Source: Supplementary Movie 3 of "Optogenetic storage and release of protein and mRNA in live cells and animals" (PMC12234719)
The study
The authors build a light-sensitive protein assembly from PixD and PixE, which bind each other in the dark and separate under blue light, and test it with different cargoes in cultured cells, neurons and mice.

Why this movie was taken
It tests the protein version in a cell with a soma and long, narrow neurites. A cultured rat hippocampal neuron expresses Protein-RELISR (VHHGFP-DsRed-PixD, whose nanobody binds GFP, plus SNAPtag-PixE) together with EGFP as cargo. Three stacked panels show the same field: top, merge (EGFP green; DsRed probably magenta, so overlap looks white); middle, EGFP; bottom, DsRed, labelled Protein-RELISR. The lower two are inverted, so darker means brighter fluorescence. The blue circle marks the area given local 488-nm light; its position changes during the movie, to cover sites in neurites and soma. Confocal imaging; the clock runs from 00 to 15:11, probably min:s. Scale bar 10 µm.

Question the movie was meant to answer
What happens to the EGFP and DsRed signals inside the illuminated circle, and in the rest of the neuron, when light is applied locally?

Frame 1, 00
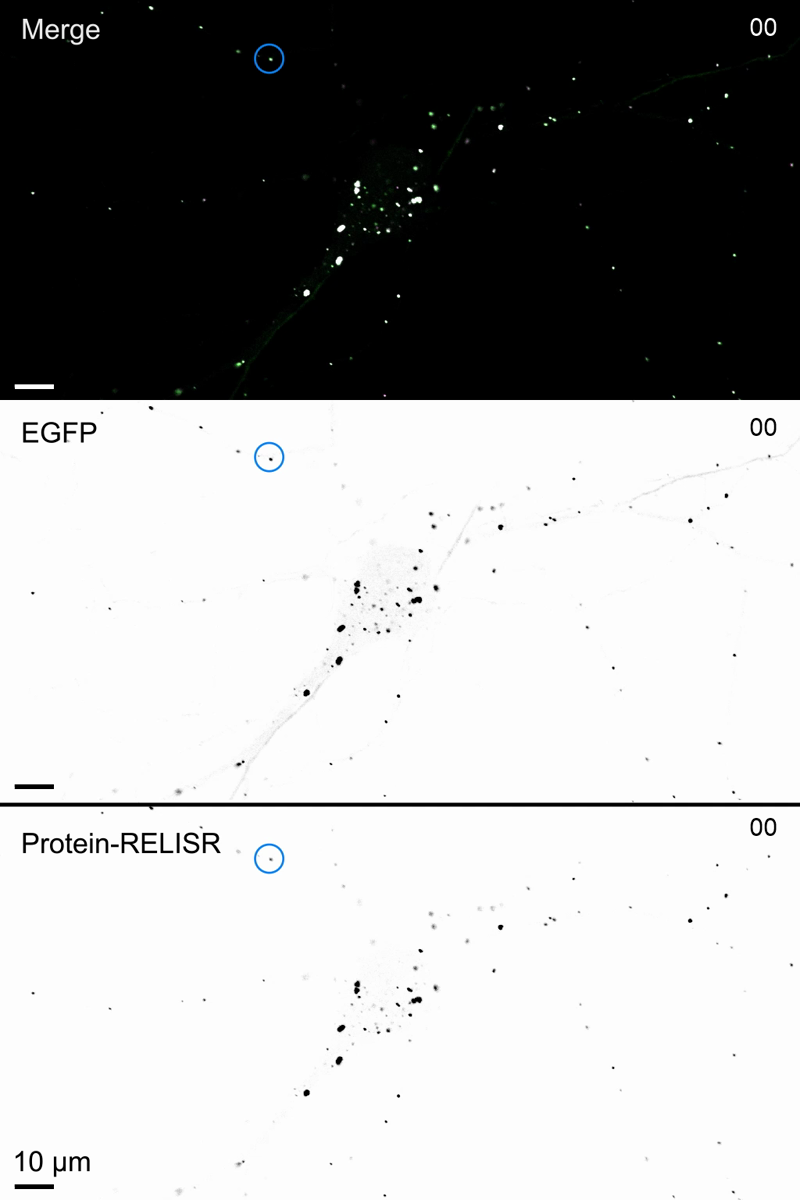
This cultured hippocampal neuron stores EGFP in protein condensates. PixD and PixE bind in the dark, and tetrameric DsRed probably adds the multivalency that lets these complexes grow into condensates, while the nanobody on the DsRed-PixD chain holds EGFP inside. Blue light is sensed by the flavin in PixD's BLUF domain and loosens PixD from PixE. It should not break the nanobody–EGFP bond, so released EGFP probably diffuses away still attached to DsRed-PixD. The experiment asks whether a small patch of light can open one store while the others stay closed, and how far the freed protein spreads in a thin neurite compared with a roomy soma.

At time zero the neuron is in its assembled state. EGFP and DsRed share most puncta, as expected if the nanobody has loaded the cargo. The largest condensates lie in the soma and the thick process leaving it, perhaps because more protein is available there to fuse or grow; smaller ones are strung along thin neurites. A few look richer in EGFP than DsRed, so loading probably varies. Faint EGFP in the soma and some processes shows that a dilute pool remains. The first target holds a small, still intact condensate, apparently in a thin neurite far from the soma.

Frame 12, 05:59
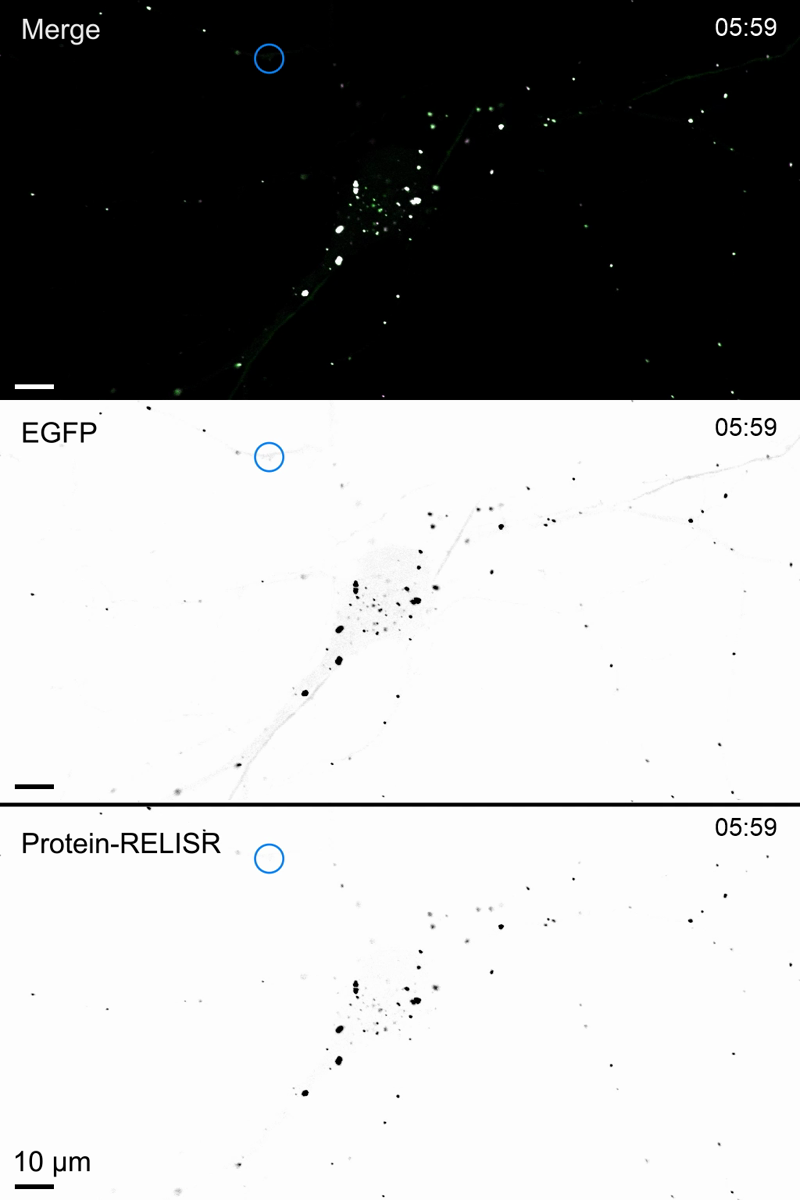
The illuminated neurite has opened its condensate, while the rest of the neuron keeps its stores closed. Inside the circle the punctum has gone from both the EGFP and DsRed channels, as expected if PixD lets go of PixE and the whole assembly falls apart. The shaft already held a little EGFP at time zero; that dilute signal is now about twice as strong just beyond the circle, which favours release and spread along the shaft over simple bleaching or movement out of focus. DsRed also leaves a very faint smear inside the circle, with wisps along the shaft, so at least some DsRed-PixD has dispersed too, perhaps still carrying EGFP.

The nearest EGFP punctum along this process persists just outside the circle, so the light, and any activated PixD that diffuses out, has not emptied its neighbour. The large somatic condensates also remain. Small somatic puncta have rearranged, probably by cytoplasmic motion rather than light. The six-minute gap hides how fast the release was.

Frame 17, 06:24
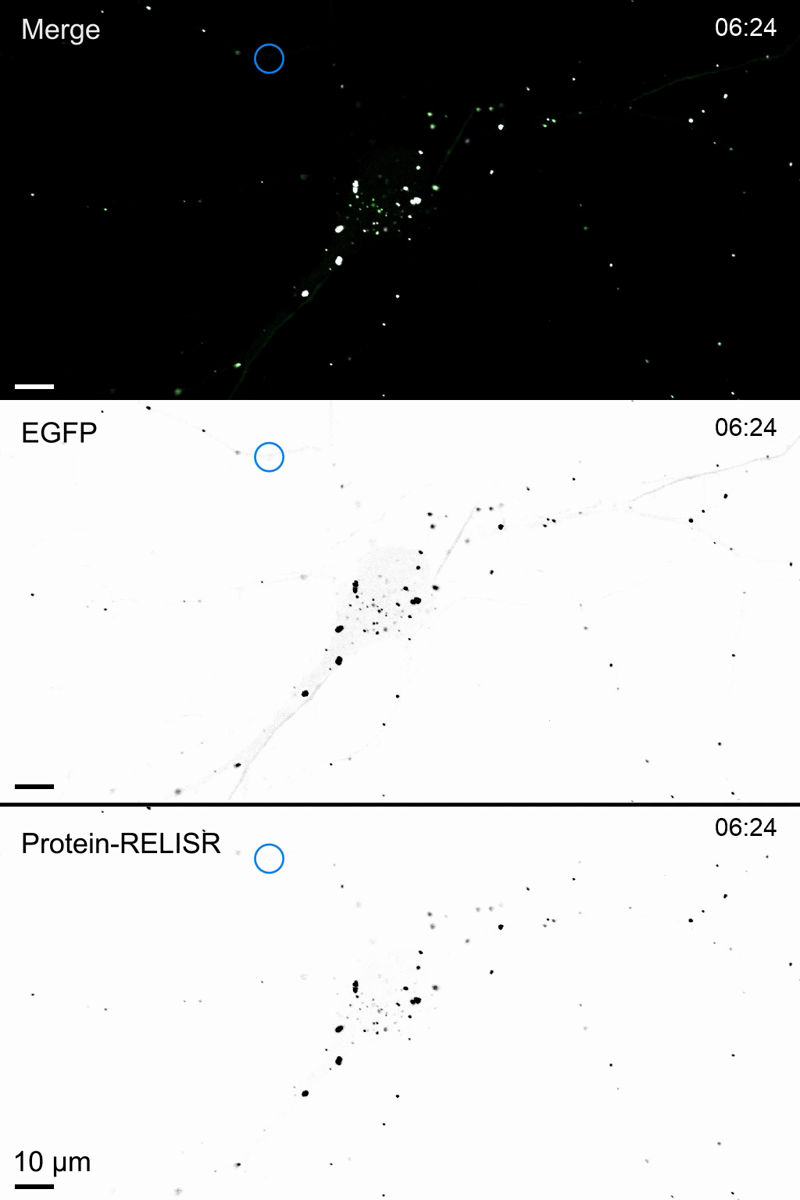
The illuminated neurite keeps its store open, and the neuron outside the circle barely changes over these 25 seconds. No EGFP or DsRed punctum has re-formed in the circle, so PixD and PixE have not visibly reassembled there. If the light is still on, PixD is probably held in its activated state; if it is off, dark recovery and regrowth need longer than this. The dilute EGFP inside the circle falls by almost half, the shaft on either side fades less, and the faint DsRed smear nearly disappears. This fits freed protein thinning out along the shaft. Dilute EGFP in other neurites does not fade, so bleaching of the whole field is an unlikely cause, though local bleaching by the spot could add to it.

The neighbouring EGFP punctum just outside the circle persists, as do the large condensates in the soma and thick process. The smallest somatic puncta again shift position while the large ones stay put, which supports cytoplasmic motion rather than light-driven release: small assemblies are probably freer to move through the crowded soma.

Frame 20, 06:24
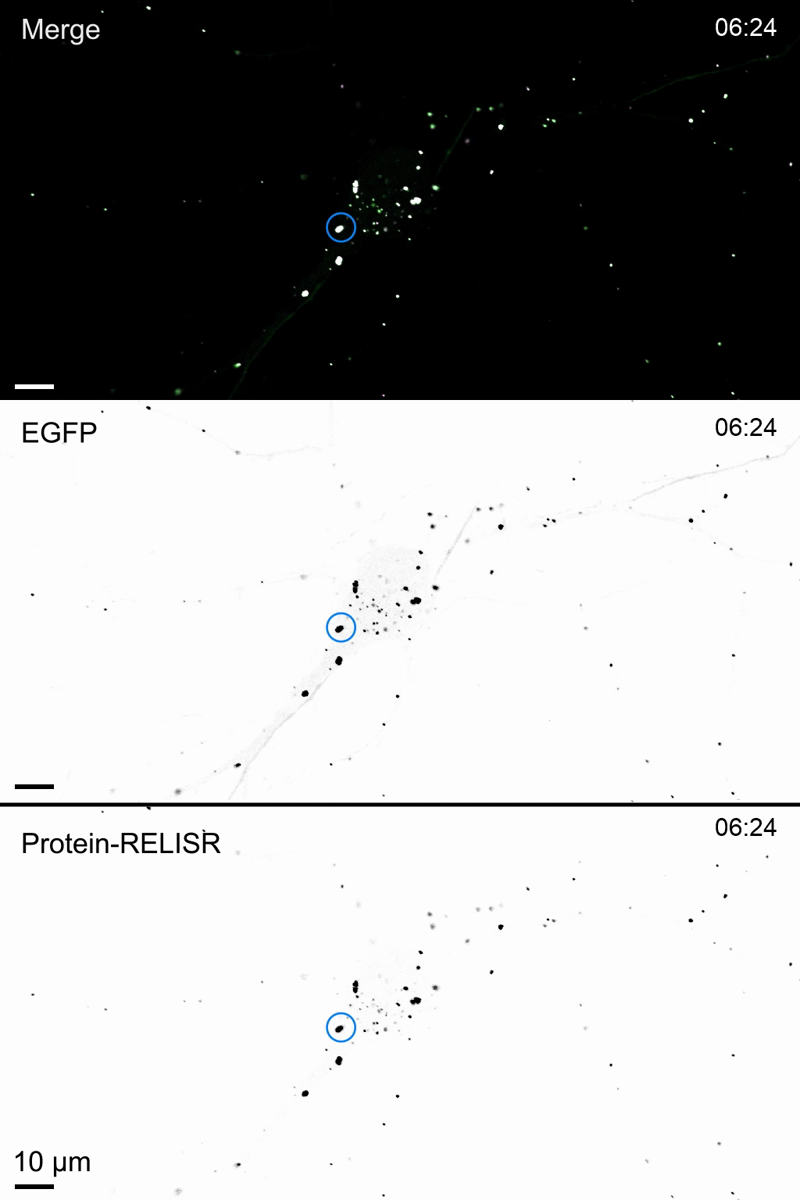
The neuron is seen here at the same moment as before: the clock still reads 06:24 and the image is the same one, with only the marked target moved. The circle now surrounds one of the largest condensates, at the edge of the soma near the base of the thick process. This store is intact and bright in both EGFP and DsRed, so PixD and PixE still hold together there, and this is effectively its baseline. It poses a harder test than the neurite punctum, because more PixD–PixE bonds must be loosened and the freed EGFP can dilute into a much larger volume. In purified complexes, release of PixE needs two PixD subunits to be excited together, so the response depends steeply on light intensity (PMC5899715); a dense store may therefore need a good dose. Similar large condensates nearby serve as unlit controls.

Because no time has passed, the first site gives no new evidence: its store is still open and EGFP still traces the shaft.

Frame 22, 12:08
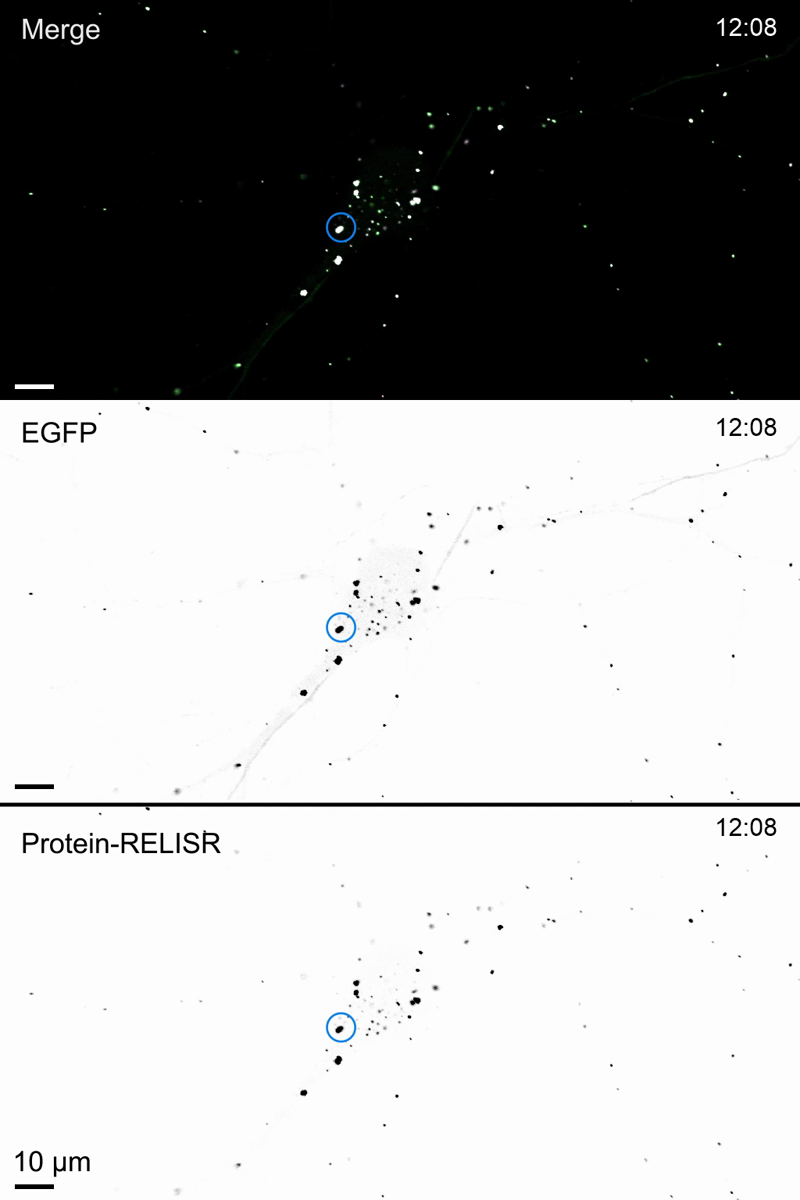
The neuron still holds its large store at the edge of the soma closed: at 12:08 the condensate is as bright in EGFP and DsRed as at 06:24, and dilute EGFP in the soma has not risen. The circle was moved on an unchanged 06:24 image, so it marks the target and does not show that light was on through these six minutes. This state is therefore probably a second baseline, before effective light reaches the store, although resistance of a large assembly cannot be excluded from this image alone.

At the first site, the dilute EGFP in the neurite has fallen back to about its level before release, and the shaft is still faintly visible. No punctum has returned. Other neurites have not dimmed, so whole-field bleaching is an unlikely cause; freed EGFP has probably spread away, or been recaptured by other condensates as PixD recovered in the dark.

Elsewhere in the soma, an unlit elongated cluster, made of two touching condensates, now shows them clearly apart in both channels, their centres about 3 µm from each other instead of 1.5 µm. They had touched without fusing, which hints that these assemblies do not merge readily; small puncta also rearranged.

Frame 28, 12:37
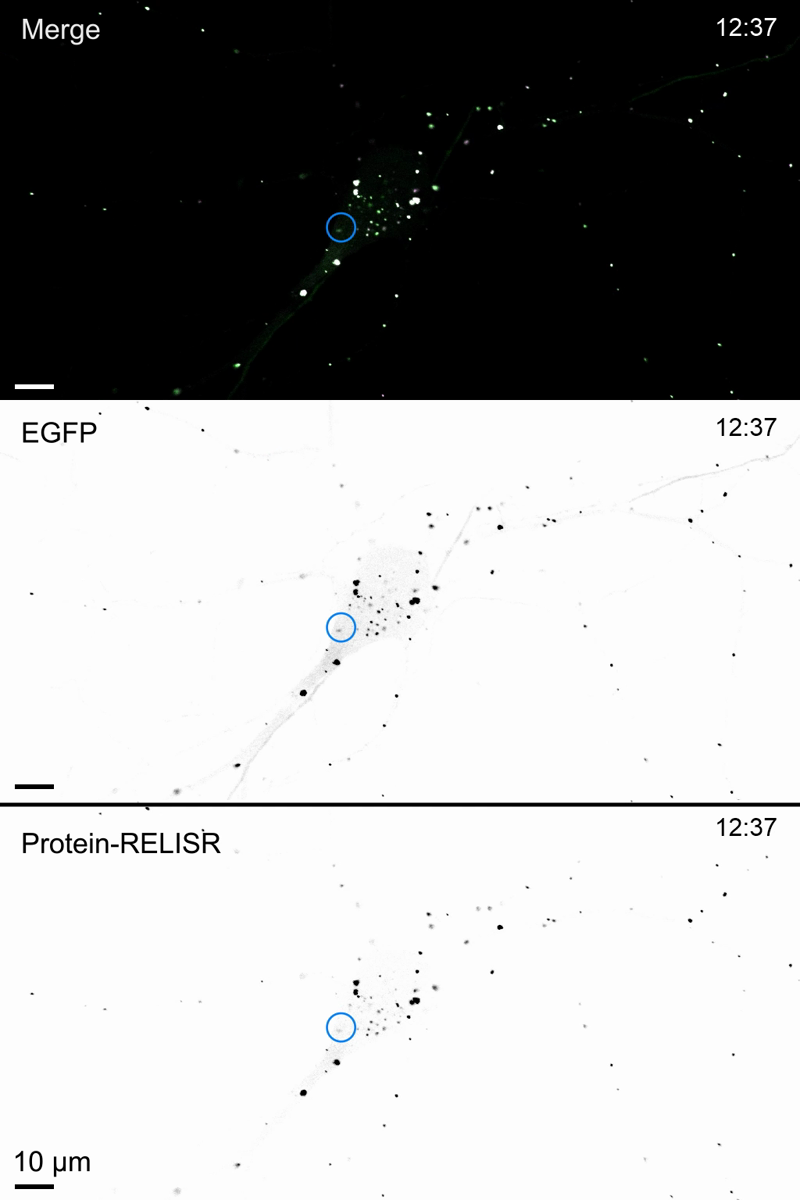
The neuron has now opened its large store at the edge of the soma: within 29 seconds, the condensate in the circle has almost vanished from both EGFP and DsRed, leaving only a faint remnant. Blue-light-activated PixD has probably let go of PixE throughout the assembly. Dilute EGFP rises about threefold in the base of the thick process beside the lit site, less than twofold in the nearby puncta-rich cytoplasm and only slightly in the far soma and distal process, so the cargo is released here and is still spreading outward. DsRed rises in the same graded pattern, as expected if EGFP leaves still held by DsRed-PixD.

Such a speed argues that size alone does not make this store resistant. In a HeLa cell of the same study, a lit cluster also dissolved within about 10 seconds and left a local DsRed haze.

The large condensates elsewhere in the soma, and those along the neurites, persist. The nearest neighbour, about 8 µm away in the base of the thick process, shrinks by roughly a third in both channels. Other large condensates keep their size, so a focus shift is a poor explanation; it has more likely partly dissolved through scattered light or activated PixD diffusing in.

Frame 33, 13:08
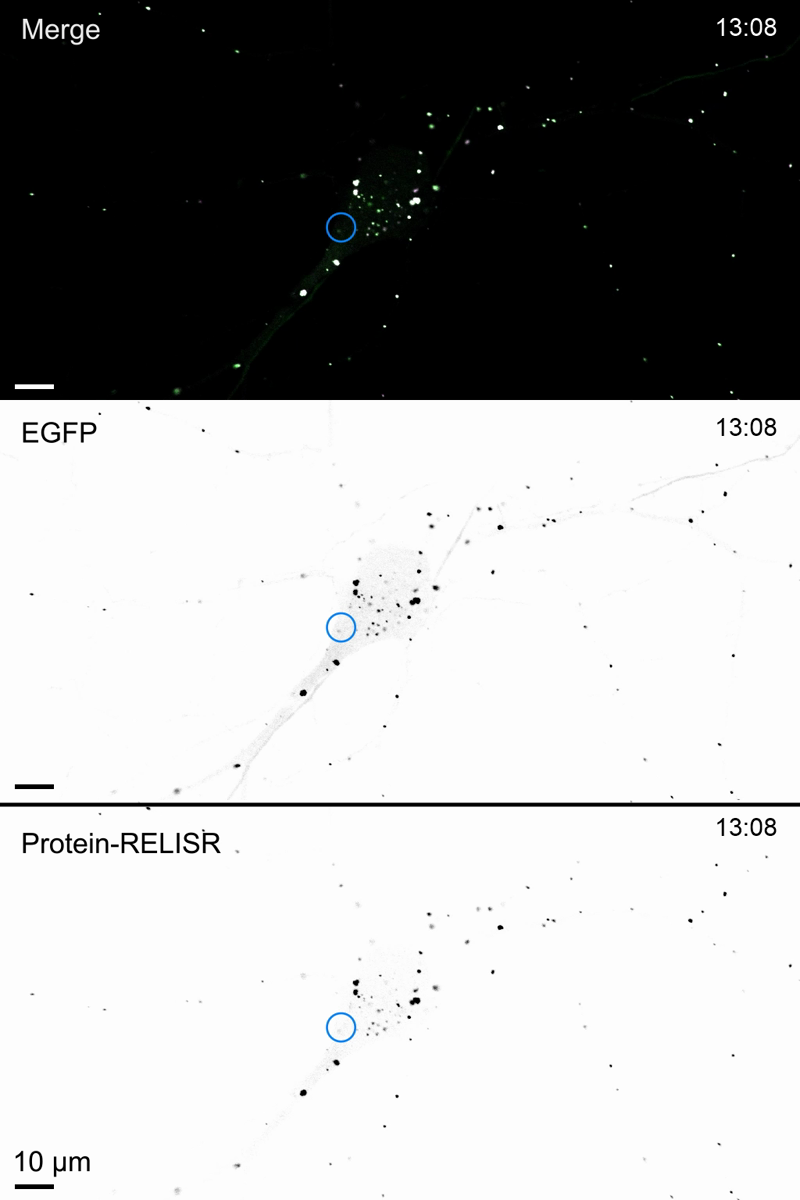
The neuron finishes emptying the lit store at the soma edge: the faint remnant inside the circle fades further in both EGFP and DsRed, and nothing has re-formed there. Most of the protein had left by 12:37, so the last 31 seconds show only the tail of dissolution, probably the final PixD–PixE contacts letting go while PixD stays activated.

The freed protein is now evening out. The haze in the base of the thick process, strongest right after release, falls by about a quarter in both EGFP and DsRed, while dilute EGFP in the rest of the soma creeps up. A fall at the source with a rise farther away points to diffusion rather than bleaching. In a HeLa cell of the same study, the DsRed haze took about a minute and a half to level across the cell.

The neighbour in the base of the thick process loses a little more, much less than in the previous interval, so its partial dissolution is slowing. The other large somatic condensates stay closed despite sitting in this haze, so release remains confined to the lit spot and its closest neighbour.

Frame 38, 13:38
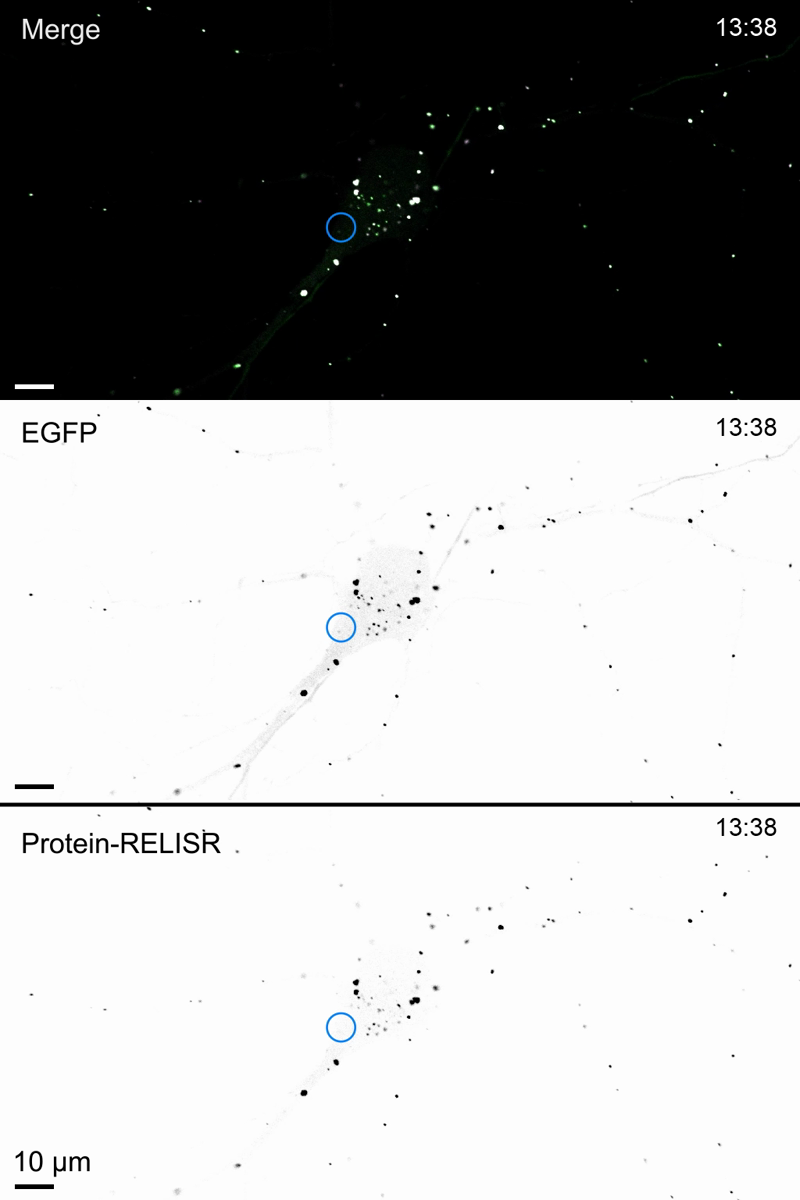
The neuron holds its new state: over these 30 seconds the lit site at the soma edge stays open, with only a barely visible EGFP speck inside the circle, almost none in DsRed, and no regrowth. Dilute EGFP in the soma and thick process is nearly as strong as before, slightly lower at the base of the process and slightly higher in the soma, so mixing is nearly complete and loss into the neurites, recapture and bleaching are slow. A minute after the main release, PixD and PixE have not visibly rebuilt a condensate here, either because light still holds PixD activated or because its dark recovery, and the regathering of thinly spread protein, take longer.

A rounded, puncta-free part of the soma, possibly the nucleus, already held dilute EGFP before this site was lit. Its EGFP has risen since release by less than half as much as in the puncta-rich cytoplasm, and its faint DsRed has risen in about the same proportion. This fits released EGFP staying mostly in the cytoplasm, bound to DsRed-PixD, and being seen above or below a nucleus; it gives no sign that EGFP enters alone.

The neighbour in the thick process still shrinks very slightly; the other large condensates persist unchanged and only small somatic puncta shift.

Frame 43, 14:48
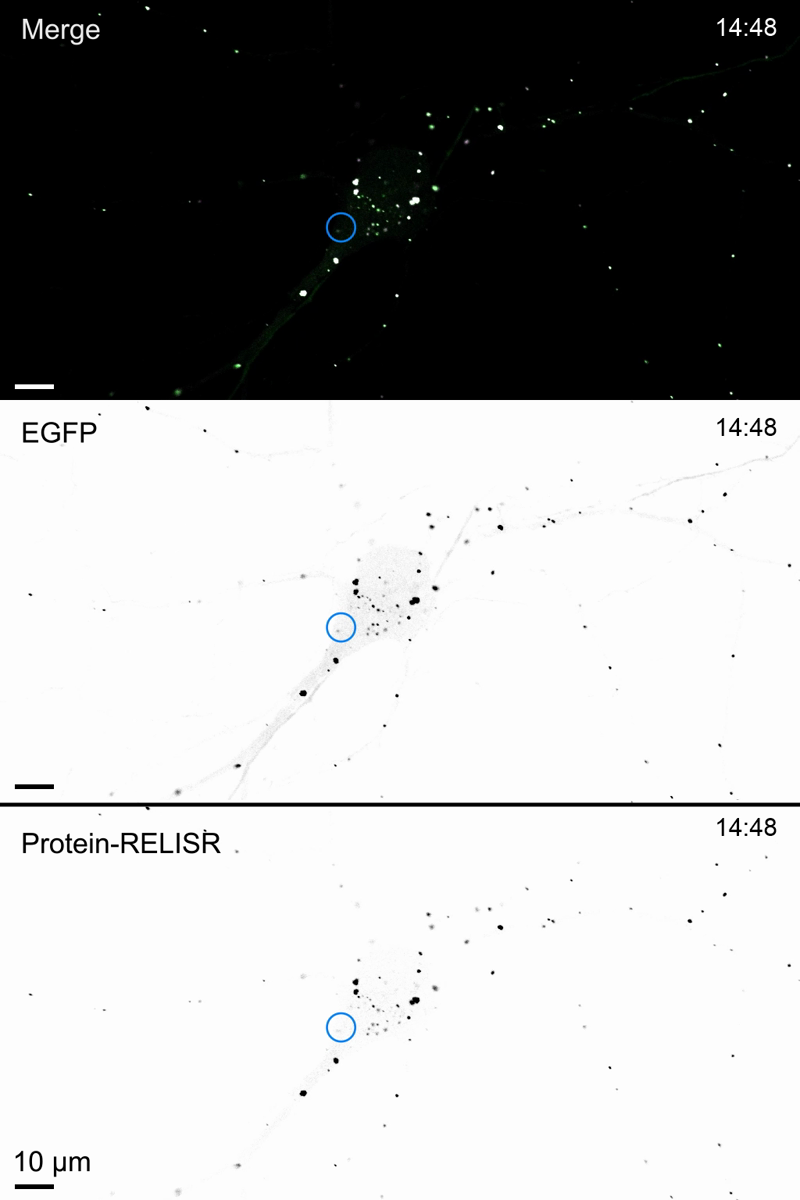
The neuron still keeps the lit store at the soma edge open, about two minutes after its main release, but the site may be starting to regain a little protein. The EGFP speck inside the circle is clearer than at 13:38, with a trace of DsRed. It could be a remnant seeding regrowth as some PixD rebinds PixE, but a small punctum drifting in or a focus shift would look the same. Either way, it holds only a tiny fraction of the original store.

The dilute EGFP in the soma and thick process has not clearly fallen, so most released cargo has not been regathered. In other work, BLUF proteins such as PixD return to the dark state in seconds to minutes (PMC5899715), so light may still be holding PixD activated. Rebuilding can also be much slower than PixD's own recovery: in a HeLa cell of the same study, DsRed puncta regained at most about a sixth of their starting signal in the hour after blue light stopped. Spread-out protein may simply be too dilute to condense quickly.

The large unlit condensates and the neurite puncta persist, while small somatic puncta only shift position, so release remains local.

